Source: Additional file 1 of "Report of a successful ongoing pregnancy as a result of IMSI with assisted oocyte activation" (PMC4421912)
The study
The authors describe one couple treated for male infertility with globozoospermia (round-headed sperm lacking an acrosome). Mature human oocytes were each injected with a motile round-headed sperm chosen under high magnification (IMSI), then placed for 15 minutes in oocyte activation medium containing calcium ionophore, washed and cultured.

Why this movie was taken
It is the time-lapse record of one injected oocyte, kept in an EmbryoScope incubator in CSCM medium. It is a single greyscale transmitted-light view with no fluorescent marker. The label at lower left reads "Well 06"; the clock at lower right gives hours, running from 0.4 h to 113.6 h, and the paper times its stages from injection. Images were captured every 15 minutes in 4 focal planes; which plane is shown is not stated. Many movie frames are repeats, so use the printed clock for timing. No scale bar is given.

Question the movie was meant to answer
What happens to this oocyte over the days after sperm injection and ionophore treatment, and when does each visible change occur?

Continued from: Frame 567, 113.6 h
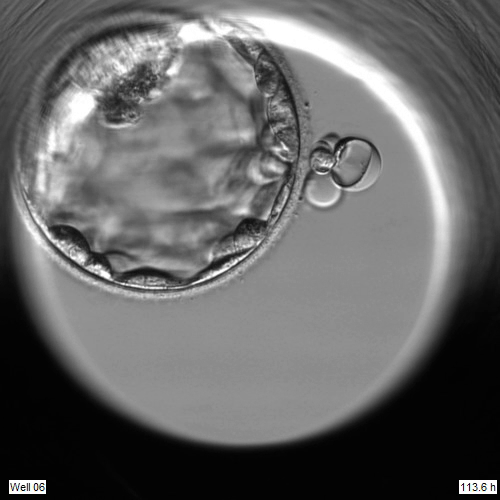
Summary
A mature oocyte waits in metaphase II until calcium releases it. Here it left that arrest and formed a granular nuclear patch by about 6 h and an outlined pronucleus by 8.2 h. Two overlapping pronuclei are clearest at 22.0–22.6 h; they dissolved by 23.2 h. Cleavage then divided the egg's cytoplasm without growth: two cells at about 25.2–25.6 h, at least three by 37.2 h, at least six by 52.0 h and at least ten by 66.4 h. Adhesion, probably with cortical tension, merged the blastomeres into a morula between about 70 and 81 h, with a brief loosening near 82 h. A cavity opened at about 87.4–88.2 h, and the outer epithelium held pressure well enough to stretch the embryo and thin its zona. Ion pumping, known from other mammalian embryos, probably drew in the water. A discrete inner cell mass candidate emerged by 98.0–98.2 h, and material appeared outside the zona from 102.2 h. Expansion was broken by three contractions, at 93.2–94.2, 107.0–109.5 and 112.0–112.6 h; the first two were followed by full or nearly full refilling and the last by partial refilling. At 113.6 h it was an expanded blastocyst still inside its zona.

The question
The movie answers clearly for the visible course: this oocyte activated, cleaved, compacted and became an expanded blastocyst by day 5. The frames at 8.2, 22.4, 25.6, 73.6–80.8, 88.2–89.6, 98.2 and 113.6 h show the main steps, and pronuclear breakdown is timed to 23.0–23.2 h, about two hours before the first furrow. Exact cell counts after the two-cell stage and second polar body extrusion remain uncertain. The movie only partly answers whether fertilization was normal, because two pronuclei are well supported but paternal origin is unproven. It cannot show that ionophore caused activation, since there is no untreated control, nor report chromosome content, implantation or birth. Complete hatching is not seen.

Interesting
First, the blastocyst contracted three times, losing roughly 15%, 40% and 25% of its volume, and the zona thickened each time. In the first, a row of small wall cells formed only after shrinkage began, and a probable division at 101.4 h caused none, so mitosis alone is a weak explanation. The contractions are clear; the cause is a guess. Clinical work calls losses under 50% contractions [PMC6993169] and links repeated collapses to aneuploidy [PMC11247853], but nothing here reports chromosomes. Labelling chromosomes, ZO-1 and myosin in mouse blastocysts while tracking dye leakage would separate leak from contraction.

Second, bodies accumulated outside one flank of the zona from 102.2 h. They grew until about 108.2 h, were reshaped or moved as the second and third contractions began, and did not grow during the refill after 109.8 h. Pressure may force blebs or cells through a narrow hole, perhaps the injection track, and that site may also leak. The accumulation and the timing are clear; content, route and any causal link are unknown. Membrane and DNA labels, plus comparison with uninjected embryos, would help.

Third, the inner cell mass candidate formed a bubble that held granules at 112.2–113.0 h, during the last contraction, and vanished by 113.2 h. This could be reversible blebbing from stress or cortical tension; confidence is moderate because focus varies. Membrane and myosin imaging with caspase and SOX2 staining would test it.

